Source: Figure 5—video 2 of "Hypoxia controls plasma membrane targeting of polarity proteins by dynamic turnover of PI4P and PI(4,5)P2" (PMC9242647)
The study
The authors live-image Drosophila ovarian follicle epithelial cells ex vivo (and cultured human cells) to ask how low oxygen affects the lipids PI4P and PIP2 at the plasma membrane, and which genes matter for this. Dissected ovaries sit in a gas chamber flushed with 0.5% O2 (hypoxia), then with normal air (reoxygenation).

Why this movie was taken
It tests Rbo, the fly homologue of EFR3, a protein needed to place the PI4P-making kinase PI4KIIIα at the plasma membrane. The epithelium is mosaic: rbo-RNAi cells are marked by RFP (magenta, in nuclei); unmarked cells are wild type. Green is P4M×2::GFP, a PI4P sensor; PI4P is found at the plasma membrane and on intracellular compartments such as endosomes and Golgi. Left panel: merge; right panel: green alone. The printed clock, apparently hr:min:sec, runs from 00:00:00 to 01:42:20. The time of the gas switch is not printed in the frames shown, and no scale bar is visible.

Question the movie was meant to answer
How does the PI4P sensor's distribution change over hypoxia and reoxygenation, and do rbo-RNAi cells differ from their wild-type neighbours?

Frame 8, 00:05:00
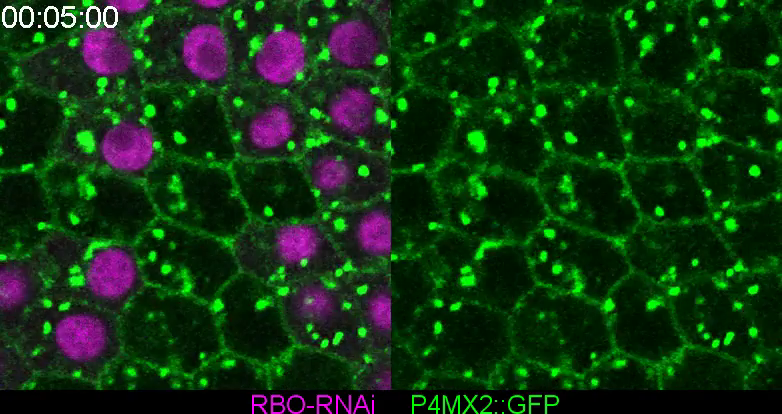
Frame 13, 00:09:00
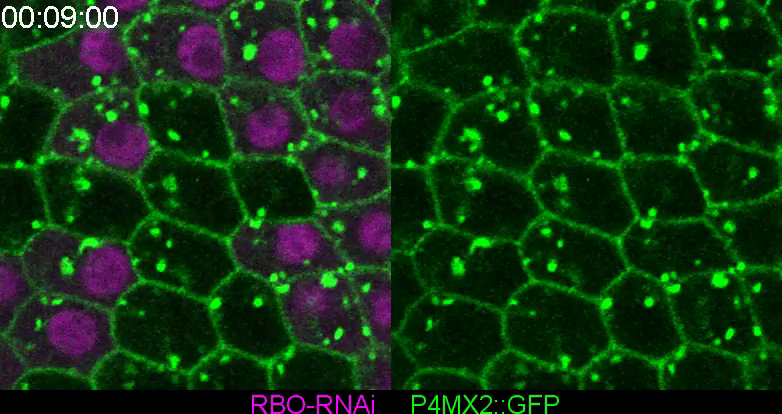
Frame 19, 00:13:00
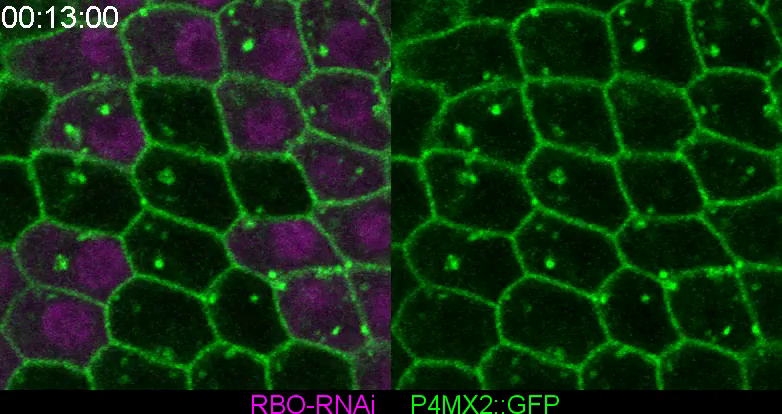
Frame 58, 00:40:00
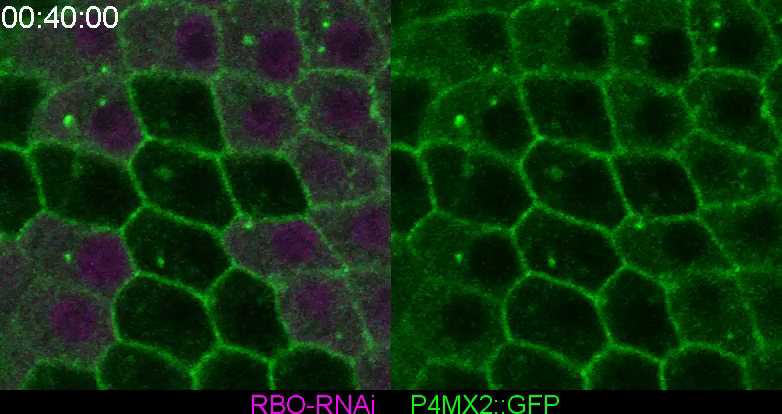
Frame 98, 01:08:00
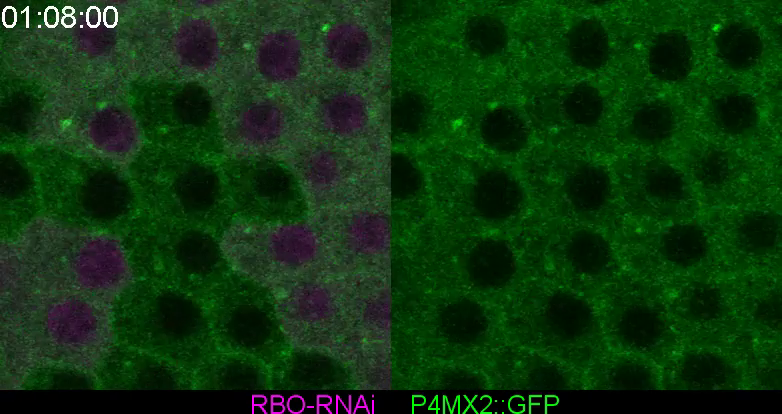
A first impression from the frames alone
The surface-dominant PI4P state is passed through on the way down and on the way up. Seen: sensor goes puncta to surface (by 00:13) to cytosol (by 01:19), then back through surface (01:20-01:23) to puncta. The two paths mirror each other, though the first surface stage lasts tens of minutes and the second only a few. Inference: the surface-rich pattern may mark an intermediate energy state in which internal PI4P fails while surface synthesis still works. Biochemical work commonly reports a higher ATP Km for type III than for type II PI 4-kinases, which would simply predict that a PI4KIIIalpha-dependent surface pool fails first, so the order is unexpected unless turnover, PIP2 dephosphorylation or probe competition sets it.

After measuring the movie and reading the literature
Surface PI4P signal outlasts and precedes internal signal
In seven of seven measured wild-type fly egg-chamber cells, the marker for the lipid PI4P left internal compartments before the cell surface when oxygen fell and half-refilled the surface before the internal compartments when air returned, as the source paper already reports and discusses.

The decisive test of cause, ATP and PI4P followed together in the same follicle cells at graded ATP with non-limiting probe, is not in any movie, so the proposed energy state is untested. What can be checked is order.

In 7 of 7 measured wild-type cells of one movie, internal spots were half gone by 9-17 minutes, the surface brightened to a peak at 14-21 minutes and was half lost only at 46-50 minutes. After air returned, the surface was half restored at 80.4-81.5 minutes and the spots at 81.6-85.0 minutes, again 7 of 7. On a stricter test, the first 10% of spots came with or before surface half-recovery in 2 of 7. The stages mirror each other only in order: the lag is 33-37 minutes down and 1.3-3.8 up, with a lower second peak. Whole-cell signal is roughly conserved, so bleaching is not the reason.

The downward order repeats in 4 of 4 other follicle movies (8/8 and 10/10 cells measured; two by eye). The upward order is less secure: visible by eye in two, weak in one, not seen in Figure 3-video 1, and my automated counts did not confirm it (4/7 and 3/10; 5/9 and 3/5). Among rbo-RNAi cells, spots came first in recovery in 5 of 8, one had no measurable surface return, and two were surface-first; several surface signals were weak. This suggests, without proving, that surface-first recovery needs the machinery that places PI4KIIIalpha.

Freed probe probably adds to the surface peak, since cytosolic probe is lowest then. Competition alone does not explain surface-first refilling. One ATP window fits poorly with the paper's follicle ATP trace, at its floor by about 11 minutes, but that is another sample and an uncalibrated sensor. Slow turnover, PIP2 conversion and transfer from internal membranes remain open.

None of this is new. The source paper states both orders, attributes the surface rise to freed sensor, plots the rise and the recovery peak for this experiment, and discusses the conflict with published ATP Km values. In 2 of 2 HEK293 cells in one movie, internal structures stayed bright while the surface dimmed, but they are overexposed and partial loss is possible, so this is only a caution about generality.

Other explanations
Figures are for each as a contributor and overlap.
A. One ATP window where internal synthesis fails and surface synthesis persists. For: same order both ways, 7/7 WT cells. Against: the paper's follicle ATP sensor is near its floor by about 11 min and flat to about 33 min, while the surface here stays above half to about 46 min; in HEK cells MaLionR falls about 3.6-fold by frame 25 while surface signal falls and fluctuates afterwards, and the paper says surface recovery precedes detectable ATP rise. These compare different samples with uncalibrated or floor-limited sensors, so A is weakened, not refuted. About 30%.
B. Probe competition alone, without pool priority. For: cytosolic probe dips as surface peaks; authors invoke free sensor. Against: does not explain why internal sites go first, nor surface-first refilling with ample free probe at 79 min. About 15% as sole cause; very likely contributes to brightness. Needs a low-expression or non-limiting probe; not available.
C. Transfer of PI4P from internal membranes to the surface, proposed by the authors. Untested here. About 25%.
D. PIP2 turned into PI4P at the surface during hypoxia. For: PIP2 probe leaves before P4M. Does not explain surface-first recovery. About 35%, downward only.
E. Imaging artefact. Against: roughly conserved whole-cell signal, small drift after the first minutes, travelling recovery front, neighbouring cells of different genotype differing. A display or acquisition change at the gas switch is possible but cannot produce the within-cell order. Under 3%.

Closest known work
PMC9242647 (the source paper; opened and read) is the nearest: same order both ways, same freed-sensor remark, same Km paradox. Left as new: only the wording of one symmetric 'intermediate energy state' and the proposed graded ATP clamp, neither of which is tested by these data.
Search listings only, not opened: PMC10491111 (ORP2 and surface PI4P turnover), PMC11099152 (PI transfer proteins), PMC6567041 (PI4P probes for the plasma membrane); the listed text concerns PI4P supply, turnover or probes, not an ATP-loss sequence. Eight searches listed no other paper with this sequence. Dong et al. 2015 is known here only through the source paper's citation.

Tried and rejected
Up-order in Fig 1-video 1 and Fig 1-video 3 with early-hypoxia outlines gave 4/7 and 3/10; late boundary values were negative, so outlines had drifted off. Re-outlined in recovery with drift correction: surface became positive, count 5/9 and 3/5, median lag positive (4 and 10 frames), but some outlines split cells and crossing membranes could score as puncta. I did not check each failing cell, so these stay as non-confirming results. HEK area above 200 cannot measure amount because of saturation: it falls from 3947 to about 2300-2700 in the top cell during block, so some internal loss there is possible. WT cell 2 has an unreliable starting surface value because of early drift; its event times do not use it.
Corrections to my earlier draft: RNAi recovery is 5/8 puncta first plus 1/8 with no surface return, not 6/8 puncta first; the HEK ATP-sensor fall is about 3.6-fold; eight searches were made.

